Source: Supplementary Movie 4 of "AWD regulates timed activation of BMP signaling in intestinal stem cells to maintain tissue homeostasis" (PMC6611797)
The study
The authors examine how the BMP type I receptor Thickveins (Tkv) is controlled in intestinal stem cells (ISCs) of the adult female Drosophila midgut during the response to gut infection, using reporters, genetic perturbation, fixed-tissue staining, flow cytometry and live imaging.

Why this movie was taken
It is the infected, otherwise wild-type condition in a set of live movies that also includes uninfected guts and guts with altered levels of the protein AWD. ISCs overexpress GFP-tagged Tkv (green) for 6 days under an ISC-specific, temperature-controlled driver. Flies were fed the bacterium Ecc15 for 20 h, then the gut was dissected and imaged ex vivo in low-melting agarose on a confocal microscope (40× objective). LysoTracker (red) marks lysosomes, which are acidic compartments. Single panel with both colours merged; one frame every 30 s. The printed clock (minutes:seconds) runs from 00:00 to 19:30, although the legend says 30 min. No scale bar is shown.

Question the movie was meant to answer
Where is Tkv-GFP within ISCs of infected guts, how does its distribution change over time, and how does it relate to lysosomes?

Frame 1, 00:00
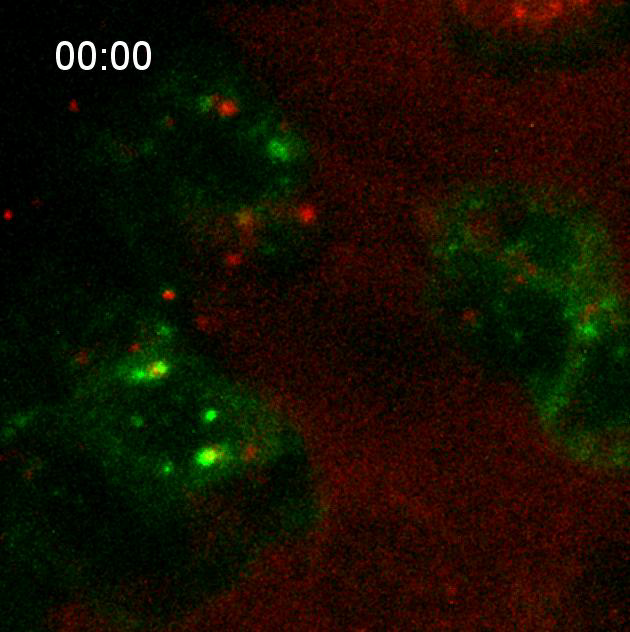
The labelled cells are intestinal stem cells (ISCs), small progenitors at the base of the midgut epithelium that divide to replace enterocytes lost to infection. From other work, BMP ligands such as Dpp bind Tkv; losing Tkv in progenitors of an unchallenged gut expands them (PMC6826283), and Tkv signalling is thought to help return ISCs to quiescence as the gut recovers. Receptor output depends on traffic: Tkv reaches the plasma membrane, is endocytosed, and is then recycled or carried through increasingly acidic endosomes to lysosomes for degradation. AWD, altered in the companion movies, supports receptor endocytosis and early-endosome maturation elsewhere (PMC3937027), so the movie asks which route Tkv takes 20 h into Ecc15 feeding.

At the start, Tkv-GFP is already largely intracellular in the lower-left ISC, concentrated in a few bright puncta over weak cytoplasmic signal, without a continuous bright rim. Two of its largest puncta overlap or abut LysoTracker, while others lack it, as expected if receptor occupies both pre-lysosomal and acidic compartments. The upper-left cell has dimmer puncta: the brightest lacks LysoTracker, while weaker ones sit beside acidic vesicles. In the cell group opposite, Tkv-GFP is more reticular and follows an apparent cell–cell border, so distribution varies between cells. Overexpression probably enlarges the internal pool, including receptor still in the secretory pathway, and one frame cannot show which way the puncta are moving.

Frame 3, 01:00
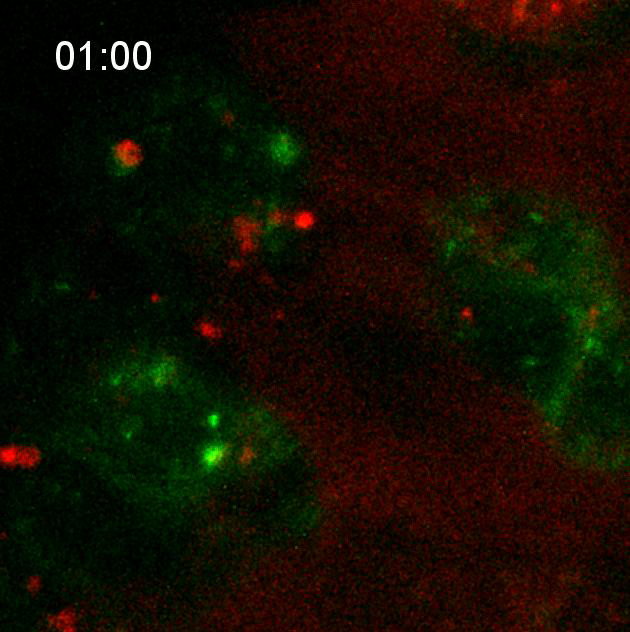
Tkv-GFP stays in discrete endosome-like compartments over this minute, and their contact with acidic organelles differs from one to the next. In the lower-left ISC, a small Tkv punctum without LysoTracker and its larger, partly LysoTracker-positive neighbour both hold their places, so neither is a brief transport carrier. The mixed cluster across the cell instead spreads into dimmer patches and loses most of its overlap with LysoTracker.

In the upper-left cell, a large acidic vesicle comes into view between 00:30 and 01:00 with Tkv-GFP along one side. This could be receptor on the vesicle's limiting membrane, or an endosome docked against a lysosome before fusion. GFP is known to dim in acid, so receptor already inside would be under-reported.

Other large acidic bodies appear elsewhere in the same 30 s, so a small focus shift or vesicles moving into the plane is likelier than new lysosome formation. The cluster's fading therefore cannot yet be called degradation.

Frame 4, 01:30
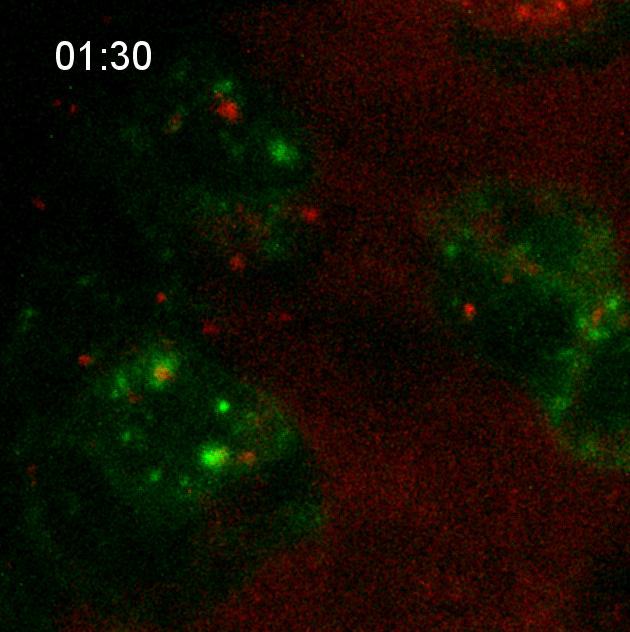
Tkv-GFP again surrounds an acidic compartment in the lower-left ISC: the cluster that had lost most of its LysoTracker overlap now has a LysoTracker-positive core within a patch of receptor. Its earlier fading was therefore probably movement through the focal plane, not degradation. In the cell group opposite, Tkv puncta also sit around an acidic body near the cell–cell border. Both arrangements fit receptor on a late endosome's or lysosome's limiting membrane, with GFP inside dimmed by acid, or several endosomes docked around a lysosome; this resolution cannot separate these.

The small Tkv punctum without LysoTracker shifts away from its large neighbour, so it is mobile after all, while that neighbour stays beside the same acidic vesicle without clearly merging.

The upper-left cell's large acidic vesicle is no longer visible, and another brightens beside a Tkv punctum. Such turnover within 30 s again favours vesicles crossing the plane, or a focus shift, over lysosomes forming or being lost.

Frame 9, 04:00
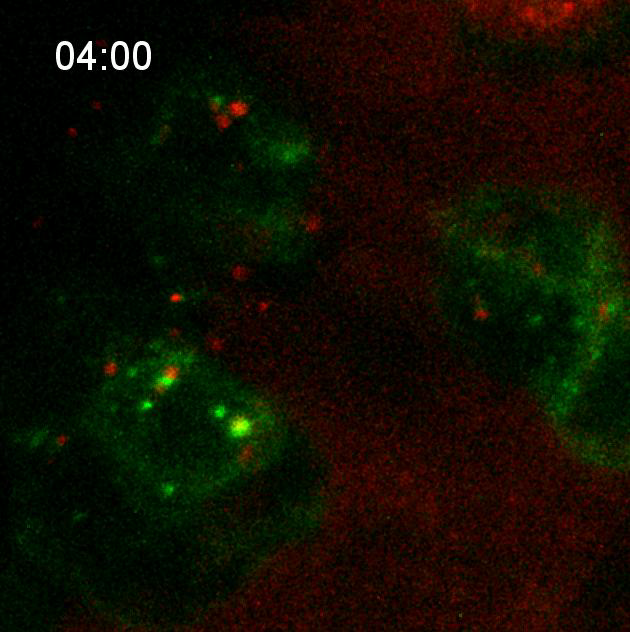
Tkv-positive endosomes in the lower-left ISC make repeated, reversible contact with acidic organelles, with no sign yet of one-way transfer into lysosomes. The large Tkv punctum overlaps LysoTracker at 02:00, but by 03:00 the acidic signal sits beside it. One acidic vesicle then lies along its edge, and overlap returns at 04:00, while another remains separate. This could be docking, brief "kiss-and-run" fusion, or vesicles passing above one another; lasting overlap with fading GFP would argue better for delivery. The small LysoTracker-negative punctum is lost from view at 02:30, perhaps within the cluster, but a similar one is separate again by 03:00, so lasting fusion is unlikely.

The other cluster resolves into Tkv puncta abutting acidic vesicles, so its earlier acidic core was probably docked neighbours rather than a receptor-coated lysosome.

In the upper-left cell, the brightest Tkv punctum has spread into a dimmer patch by 03:30, without LysoTracker overlap. Lysosomal delivery is therefore a poor explanation; the compartment may be dispersing or leaving the plane. The opposite cells keep the Tkv-GFP band along their apparent cell–cell border, consistent with receptor at or just beneath the membrane.

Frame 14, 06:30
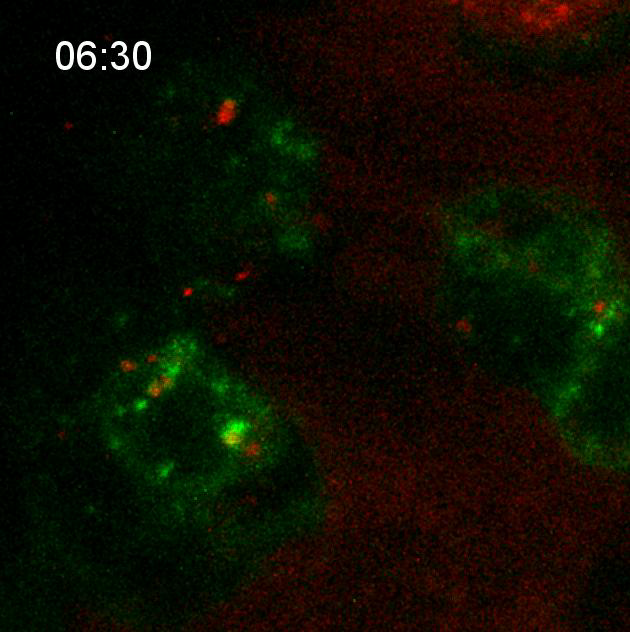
Tkv-positive endosomes in the lower-left ISC now stay with acidic compartments longer, but without clear loss of receptor signal. The large Tkv compartment keeps an acidic vesicle at its edge from 04:30 to 06:30, while the LysoTracker overlap within it weakens, returns and changes side. By 06:00 it has a LysoTracker-poor lobe joined to an acidic one, probably either docked endosomes at different stages of acidification or one late endosome with uneven receptor and acid content.

Its small LysoTracker-negative neighbour is no longer beside it after 04:00. A similar but dimmer Tkv punctum, also without LysoTracker, lies farther along the nuclear edge from 04:30 to 06:30, so the neighbour may simply have moved away. The 06:00 lobe could instead be that punctum, tethered or fusing; frames 30 s apart cannot decide.

The second cluster keeps acidic vesicles within or against its Tkv patch. In the upper-left cell, Tkv-GFP breaks into dim patches by 06:30 while its acidic vesicles stay bright, so receptor puncta there fade without visibly entering them. In the opposite cells, Tkv puncta remain beside one acidic body and the border band persists, so receptor there is probably not all committed to lysosomes.

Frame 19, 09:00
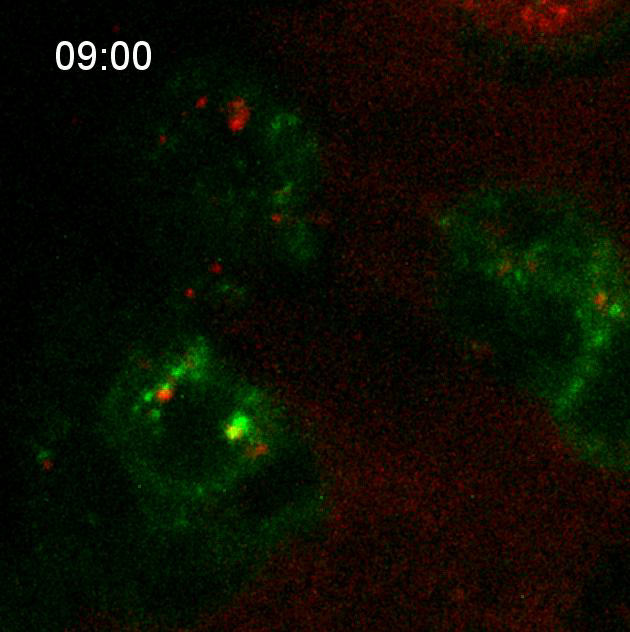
The large Tkv compartment in the lower-left ISC behaves as a dynamic group of endosomes. By 07:30 it has opened into a bright, LysoTracker-poor Tkv punctum beside a mixed Tkv–acidic one, and at 08:00 two Tkv puncta flank an acidic patch. By 08:30 they have regathered into a compact, partly overlapping body, again two-lobed at 09:00. This makes the earlier alternative of one unevenly filled late endosome less likely and favours tethered compartments at different stages of acidification, although fission and re-fusion of one organelle could look similar. Tkv-GFP remains bright throughout, so receptor is not visibly being cleared despite prolonged lysosomal contact.

The second cluster becomes a short row of Tkv puncta around an acidic vesicle beside the dark central region, probably the nucleus. In the upper-left cell, acidic vesicles form a chain at 07:30, then gather into larger bodies with little Tkv, suggesting lysosome clustering or fusion largely separate from receptor. The opposite cells keep their border band.

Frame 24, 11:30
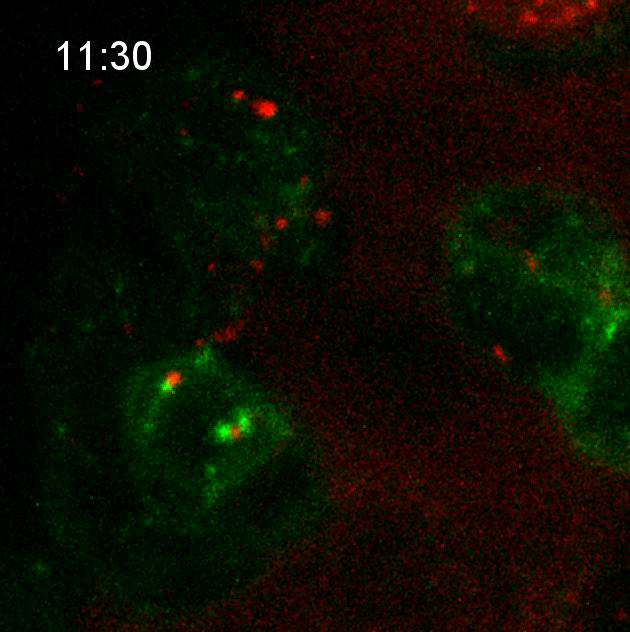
Tkv-positive endosomes in the lower-left ISC keep engaging acidic organelles without visibly losing receptor. In the second cluster, Tkv and LysoTracker overlap strongly at 10:00 and 10:30, but by 11:30 the acidic vesicle sits beside a bright Tkv punctum. That reversal argues against completed delivery and fits docking, transient fusion or vesicles crossing in depth. Fewer Tkv puncta remain in its row, through coalescence or loss from the plane.

The large Tkv compartment breaks into smaller puncta at 10:00 and 10:30, is compact again at 11:00, and at 11:30 again has two Tkv lobes flanking an acidic patch. This repeat of the 08:00 arrangement strengthens the case for tethered endosomes. The separate acidic vesicle that had kept to its flank is no longer distinct from 09:30; it may have joined the compartment or left the plane.

In the upper-left cell, several acidic vesicles appear together at 09:30. The largest is gone by 10:00, as at 01:00, while others persist, which points to a focus shift. By 10:30 this cell has lost its bright Tkv puncta, leaving weak patches that touch some acidic vesicles. Its largest acidic body keeps a smaller, separable companion, favouring lysosome clustering over the fusion suggested earlier. The opposite cells retain their border band.

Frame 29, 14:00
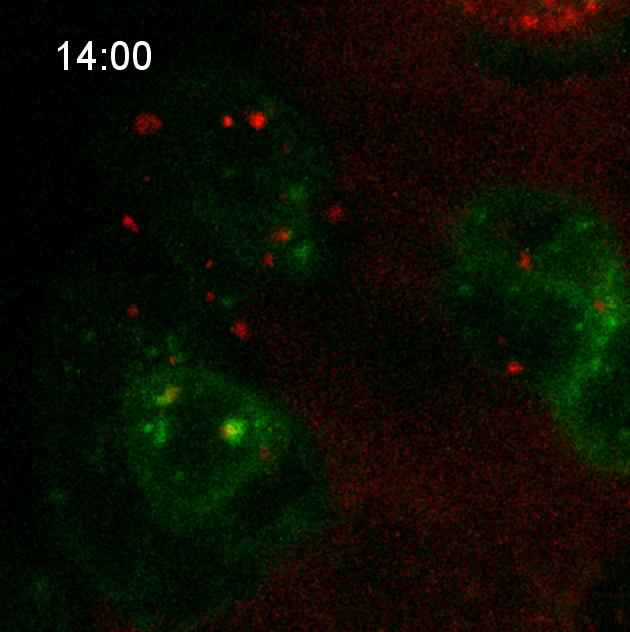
Tkv-positive endosomes in the lower-left ISC are still in close contact with acidic organelles, and receptor is not steadily lost. The large Tkv compartment closes from two lobes into one compact body with LysoTracker over its core by 12:00. The acidic signal shifts to one side by 12:30–13:00, a LysoTracker-poor lobe and a mixed lobe separate at 13:30, and at 14:00 they form one overlapping body again. That could be a lysosome moving around a tethered endosome, or the start of content mixing; peak Tkv-GFP is about a quarter lower in this last frame, too brief a change to call degradation.

The second cluster alternates between overlap (12:30, 13:30) and side-by-side contact (13:00). At 14:00 both signals fade together, which favours a depth change over acid quenching of GFP. LysoTracker-negative Tkv puncta reappear below it from 12:00, so the earlier thinning of its row was probably loss from the plane.

Between the two left-hand cells, elongated acidic signal gathers into one rounded body by 12:30 and stays that way, consistent with lysosome clustering or fusion without much Tkv. The upper-left cell's largest acidic body and its companion are clearly apart at 14:00, supporting clustering there. The opposite cells keep their border band.

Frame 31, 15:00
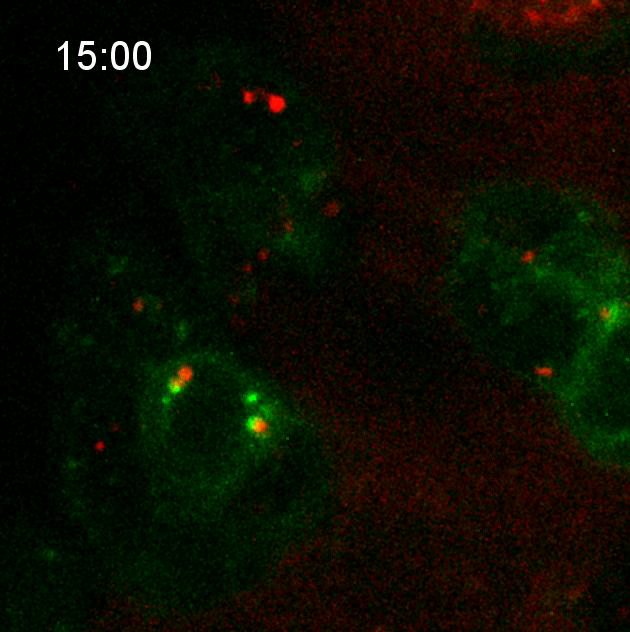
The large Tkv compartment in the lower-left ISC opens again into distinct endosomes. By 14:30 a LysoTracker-negative Tkv punctum separates from a second one that carries an acidic vesicle at its edge, and both pairings persist at 15:00. Tkv-GFP is bright again, so the dimming at 14:00 was not degradation. The return to side-by-side contact weakens the case for content mixing and again favours tethering. The acidic partner is also much brighter than at 14:00, from a return to focus, more dye-trapping acid, or both.

The second cluster sharpens into an acidic vesicle beside a partly acidic Tkv punctum, with a smaller Tkv punctum trailing, perhaps a series of endosomes at different stages of acidification. Its recovered signal supports the depth-change reading at 14:00.

In the upper-left cell, the largest acidic body and its companion touch at 14:30, then show two lobes again, fitting reversible lysosome clustering. Other acidic bodies vanish or fade, including the rounded one between the left-hand cells, probably through a focus shift. In the opposite cells, Tkv brightens beside an acidic body at the persisting border band.

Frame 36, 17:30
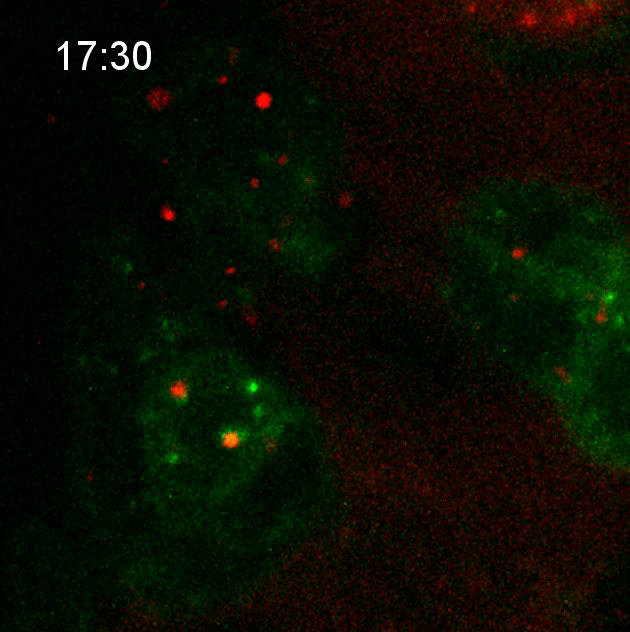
Receptor-bearing compartments in the lower-left ISC now part company, and the acidic ones carry a larger LysoTracker share. The pair within the large Tkv compartment draws together at 15:30, returns to about its earlier spacing at 16:00–16:30, and is roughly twice as far apart by 17:00, when the mixed member lies toward the nuclear region. The LysoTracker-negative Tkv punctum keeps its brightness throughout. The tether inferred earlier was therefore temporary, or the two were only neighbours.

The departing compartment already overlaps LysoTracker substantially at 16:00, is mostly LysoTracker at 17:00, and overlaps nearly completely at 17:30. Its Tkv signal falls by more than half between 15:00 and 17:00 while its LysoTracker rises. With the neighbouring punctum unchanged, bleaching cannot explain this. It is the best candidate so far for receptor entering a lysosome, with acid dimming some GFP. Tkv signal partly returns at 17:30, however, so clearance is not shown, and the narrowing dark nuclear area suggests a depth change that could hide part of the receptor. The second cluster fades at 16:00 and returns mainly acidic, with weak Tkv along its edge.

In the upper-left cell, the largest acidic body loses its companion by 16:30, again fitting reversible clustering. The opposite cells retain border-associated Tkv, with puncta beside acidic vesicles.

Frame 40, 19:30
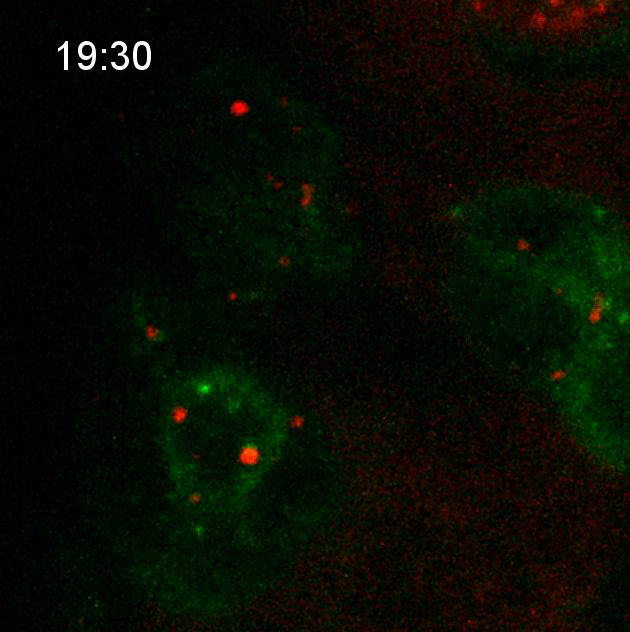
The most persistent mixed compartment in the lower-left ISC now looks more like a lysosome holding receptor. At 18:00 Tkv-GFP forms a crescent on one side of the acidic vesicle. From 18:30 the two overlap almost completely, and by 19:30 LysoTracker dominates with only a thin Tkv edge. Its Tkv-GFP falls by more than half between 18:00 and 19:30 while its LysoTracker rises slightly. The LysoTracker-negative punctum loses only about a tenth, so bleaching or overall dimming cannot account for the change. This sustained overlap with falling Tkv is the movie's strongest case for lysosomal delivery. Acid dimming of GFP, or a Tkv-bearing neighbour slipping out of the plane, could still contribute, and degradation is not shown.

The bright LysoTracker-negative Tkv punctum approaches this compartment at 19:00 but is gone from there at 19:30, when a similar one lies across the nuclear region. It may have moved, or left the plane, or fused. The second cluster is now nearly all acidic, passing through two lobes at 19:00. Receptor also touches acidic vesicles just outside the ring of cytoplasm.

The opposite cells retain border-associated Tkv, so lysosomal association remains uneven between cells.

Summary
Tkv output depends on whether endocytosed receptor is recycled, kept in endosomes or delivered to lysosomes. At 00:00, Tkv-GFP in the lower-left ISC is already concentrated in internal puncta, some overlapping acidic compartments. Until about 15:00, these endosome-like bodies repeatedly meet acidic vesicles and part again: overlap at 04:00 becomes two lobes at 09:00, and at 15:00 a LysoTracker-negative punctum sits apart from a mixed one. Receptor signal recovers after each dimming, so these contacts look more like tethering or transient fusion than one-way delivery. By 17:00 the mixed compartment has moved away, and by 19:30 it is mostly LysoTracker with a thin Tkv edge. Its Tkv-GFP falls to about a third of the 15:00 value while its LysoTracker rises by about half; the LysoTracker-negative punctum loses only about a quarter. The second cluster also becomes nearly all acidic. This suggests late transfer into lysosomes. Bleaching is too small to explain it, but acid dimming of GFP and a depth change remain possible. In the opposite cells, Tkv keeps a border-associated band that becomes broader and more diffuse from about 15:00. The upper-left cell loses its bright Tkv puncta by 10:30 while keeping acidic bodies, through dispersal, dimming or drift out of focus.

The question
Partly. In the lower-left ISC, Tkv-GFP is mainly in mobile intracellular puncta over a weak cytoplasmic pool, with no continuous bright surface rim; in the opposite cells it is more reticular and border-associated (00:00, 09:00, 19:30). Lysosomal association is frequent but partial and often reversible (04:00, 09:00, 15:00), then becomes more acidic in that ISC (17:00–19:30). The rise in LysoTracker is local: the enterocyte haze loses over half its signal and the upper-left cell's acidic signal does not rise overall. Receptor therefore reaches or touches lysosomes during infection, but the movie does not show degradation, the share of receptor committed to it, or entry from the plasma membrane. It also cannot show that infection causes this pattern. In the companion movies, uninfected cells show few, faint puncta with little LysoTracker overlap, and the infected AWD-knockdown cell holds Tkv in a broad peripheral band as well as internal patches. That is the direction expected if AWD supports internalisation, but each is one field with different staining and display.

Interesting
First, the opposite cells hold receptor along an apparent shared border. This could be a junctional signalling domain between ISCs or recent daughters, or simply two membranes together. I am fairly sure of the persistence, unsure of the meaning. Co-labelling E-cadherin and Delta, with surface staining of an extracellular Tkv tag, would test it.

Second, acidic and LysoTracker-negative Tkv compartments stay paired for minutes, then separate, and only the acidic one then loses much GFP. This may be tethering that delays degradation and leaves receptor able to signal. Confidence is moderate for association, low for function. Fast volumetric imaging with Rab5, Rab7 and Rab11 markers, an acid-resistant second tag on Tkv, plus HOPS knockdown, would help.

Third, a cell at the upper-right edge has abundant acidic signal but little visible Tkv-GFP. It could be an enterocyte under infection stress, or another cell type with high acid content. I am confident only of the contrast. Cell-type markers, an autophagy reporter and uninfected controls would distinguish these.

